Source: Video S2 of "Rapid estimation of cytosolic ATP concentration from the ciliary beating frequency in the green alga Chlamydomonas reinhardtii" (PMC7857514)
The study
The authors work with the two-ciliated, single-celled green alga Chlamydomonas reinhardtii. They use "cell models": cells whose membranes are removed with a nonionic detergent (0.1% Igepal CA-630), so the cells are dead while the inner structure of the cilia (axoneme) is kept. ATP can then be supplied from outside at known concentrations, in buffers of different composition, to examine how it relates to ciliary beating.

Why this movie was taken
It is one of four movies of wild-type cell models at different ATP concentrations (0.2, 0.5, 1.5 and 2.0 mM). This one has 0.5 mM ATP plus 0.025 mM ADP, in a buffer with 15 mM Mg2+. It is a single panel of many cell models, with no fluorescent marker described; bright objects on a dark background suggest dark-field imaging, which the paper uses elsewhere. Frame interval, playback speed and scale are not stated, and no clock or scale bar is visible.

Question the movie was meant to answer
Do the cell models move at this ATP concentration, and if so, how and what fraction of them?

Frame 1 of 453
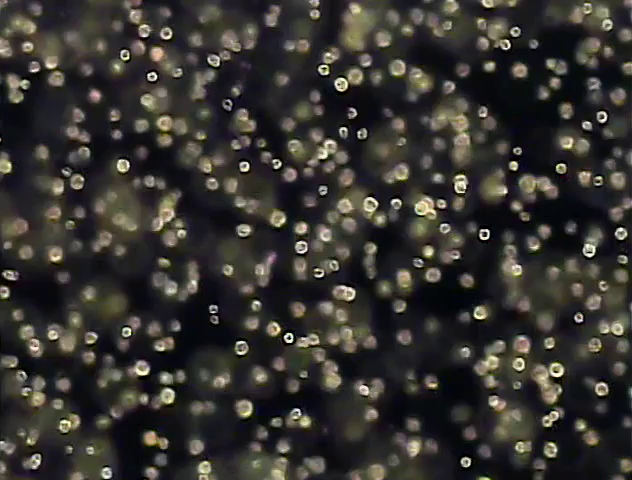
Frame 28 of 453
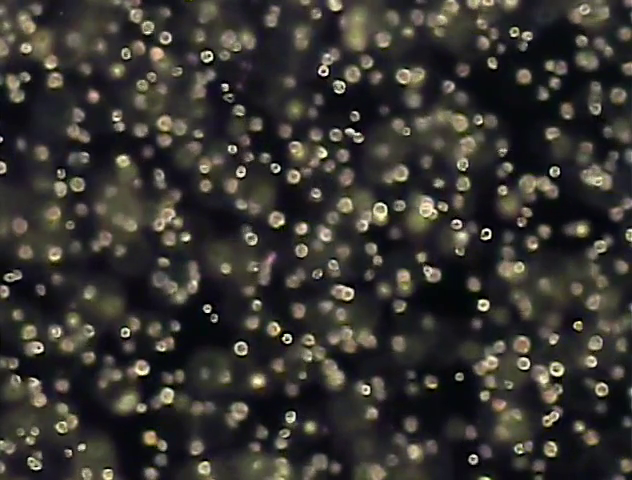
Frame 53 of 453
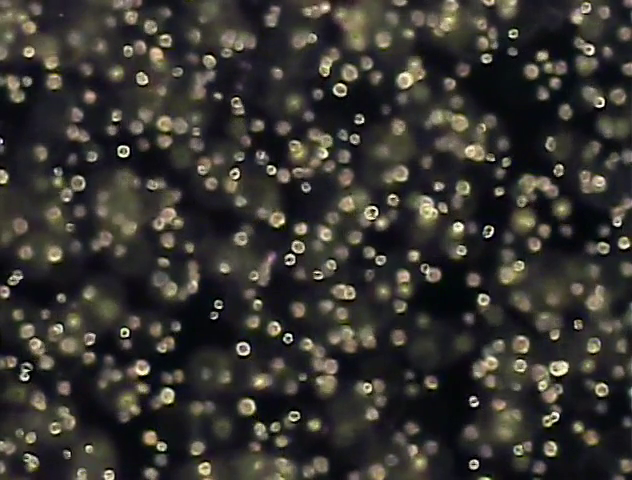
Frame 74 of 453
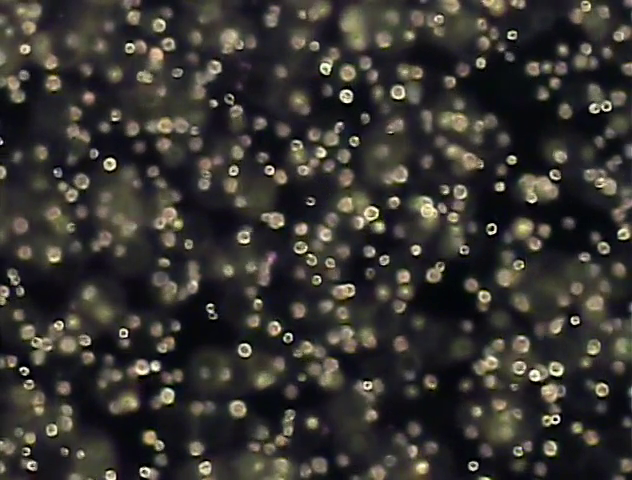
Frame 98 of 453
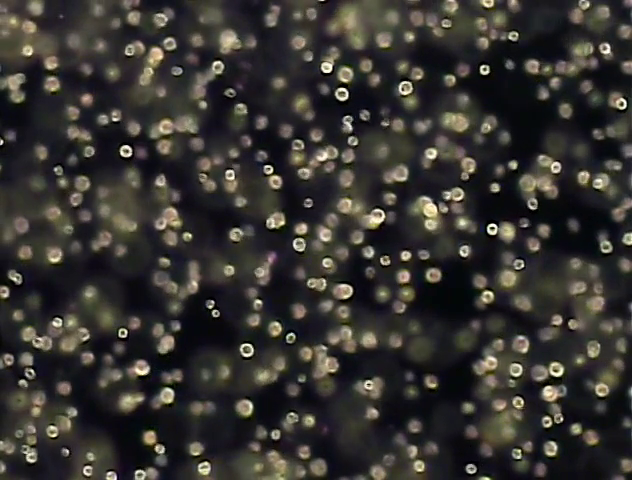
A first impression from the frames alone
Share of straight runners matches what independent all-or-none survival of two axonemes per ghost would predict. The notes' measurements give roughly two-fifths of near-focus bodies moving and about one in eight movers running straight. Suppose each of a model's two axonemes works independently with probability p, one working axoneme makes a circler and two make a straight swimmer. Then 1-(1-p)^2 = 0.4 gives p of about 0.23, and about 13% of movers should have two working axonemes. The moving-share range of 38-49% gives about 12-17%. The observed one in eight fits. This would explain still models, the many circlers and the few straight swimmers with one parameter, in place of separate causes. It could be coincidence: adhesion creates still models, intact pairs can circle, the two cilia differ intrinsically, and some movers fall between the straight and turning classes. The same model predicts about one third straight movers if three-quarters of models move, as the notes report for the 1.5 mM movie.

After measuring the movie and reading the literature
Straight-swimmer share does not show independent cilia
About two-fifths of the dead, ATP-revived algae in focus move, but whether the share running straight fits two independently surviving cilia depends on how long each path is watched, and the cilia themselves cannot be seen.

Demembranated Chlamydomonas models in this movie are still, circle tightly, or travel. The first reader proposed that each of two axonemes survives independently: none working gives a still body, one a circler, two a straight swimmer. The decisive test, scoring beating axonemes per body, cannot be run because cilia are not resolved. What can be tested is whether the proportions fit, stably, in this movie and its siblings.

They fit in part. Over 30-frame windows 812 of 2105 move and 119 of 812 movers run straight, 0.15 against 0.12 predicted; over 45 frames, 44 of 457, 0.10 against 0.11. Both agree within track-resampled intervals. Over 60 frames, 14 of 293, 0.05 against 0.11, does not. Scoring movers by extent gives 0.23 against 0.11. Longer windows make any curved path less straight, so no length is privileged, but a claim of numerical agreement needs one.

Across four movies the difference includes zero in two at 30 frames, three at 45 and none at 60. The straight share is higher in the two movies where most bodies move, as predicted; that is real support, but weak, since other mechanisms could give it.

The straight class in this movie is not what two working axonemes should produce. Its windows are slower than circling ones (median 0.38 against 0.68 px/frame), and 80 of 119 lie at 0.25-0.5 px/frame. Only 19 of 60 straight windows are followed by another, though this is twice the base rate. In mmc4 the straight windows are not slower, and 77 of 104 above 2 px/frame are straight; in the main movie 6 of 14 are. Thus a fast straight class exists, and it is probably undercounted here because only 70% of detections have a 30-frame track.

Circling has known possible causes, none tested here. One-cilium demembranated models rotate (PMC12053360); cis and trans axonemes differ in reactivated models (PMC3973360 citing Kamiya and Witman; original unavailable). Focus affects the moving share in the main movie, 0.17 to 0.44, but not in mmc2.

In the passages and figures read, the source paper gives beat frequency only. File tags appear shifted by one, so this movie is probably the 1.5 mM one (inference).

Verdict: the proportions are partly confirmed; the agreement depends on scoring; independence of the axonemes is untested and not supported.

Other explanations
1. Independent all-or-none survival of each axoneme: about 7%. For: right size at 30-45 frames in main, rising trend. Against: mmc4 low at 45 and 60 frames, mmc1 and mmc2 high at 30, slow straight class, weak persistence.
2. Unequal cis and trans axonemes cause circling (about 40% as main cause; untested). For: PMC3973360 cites Kamiya & Witman 1984 for unequal frequency and Ca2+ sensitivity in reactivated models; the buffer here has 1 mM EGTA. Against: no cilia resolved.
3. One axoneme lost or inactive, without independence (about 35%; untested). For: one-cilium demembranated models rotate, median 1.7 Hz; circlers here turn 0.214 rad/frame, about 1 Hz if 30 fps (assumed). Against: senses are near equal here, 241/259, versus 18% clockwise in those models, though viewing geometry may differ.
4. Adhesion or focal plane contributes to the still share (about 60%, not exclusive). For: moving share changes with focus in main. Against: no such change in mmc2 (0.27-0.31); adhesion not established from jitter.

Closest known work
Nearest opened: PMC12053360, one-cilium uni1 cells and demembranated models, same detergent and similar buffer; same: one-cilium models rotate with little translation; differs: a genetic one-cilium strain, no 0/1/2 distribution.
PMC3973360 (passages opened): cis/trans differences in uniflagellated live cells, cites Kamiya & Witman 1984 on reactivated models; no survival statistics in the passages read.
PMC9695637 (passages opened): stirring stochastically removes one flagellum and increases rotating cells; live cells, no binomial test in the passages read.
PMC2112995, recalled from memory as Kamiya & Witman 1984: tried, not in the open collection, unread.
PMC7616080 (ptx1): search result only.
Left as new: only the untested binomial idea itself.

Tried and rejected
Body-vibration spectra gave no usable peak. Jitter of still bodies did not settle adhesion: median 30-frame displacement 0.69 px in main against 0.20 px frame-to-frame. Drift of still bodies: main about 0.005 px/frame, mmc1 about 0.045, mmc4 about 0.05, below the moving threshold, though it can straighten slow paths in mmc1. Pipeline check: finds fast straight swimmers in mmc4, 77 of 104 windows >2 px/frame. Fast straight movers over 12-frame windows (>1.2 px/frame), as share of movers: mmc1 0.004, mmc2 0.039, main 0.071, mmc4 0.290; speed thresholds do not separate cilium number from ATP. An earlier version of this report called the match a coincidence at 85%; track-resampled intervals showed agreement in more cases, so this was lowered. mmc5 is a PDF.

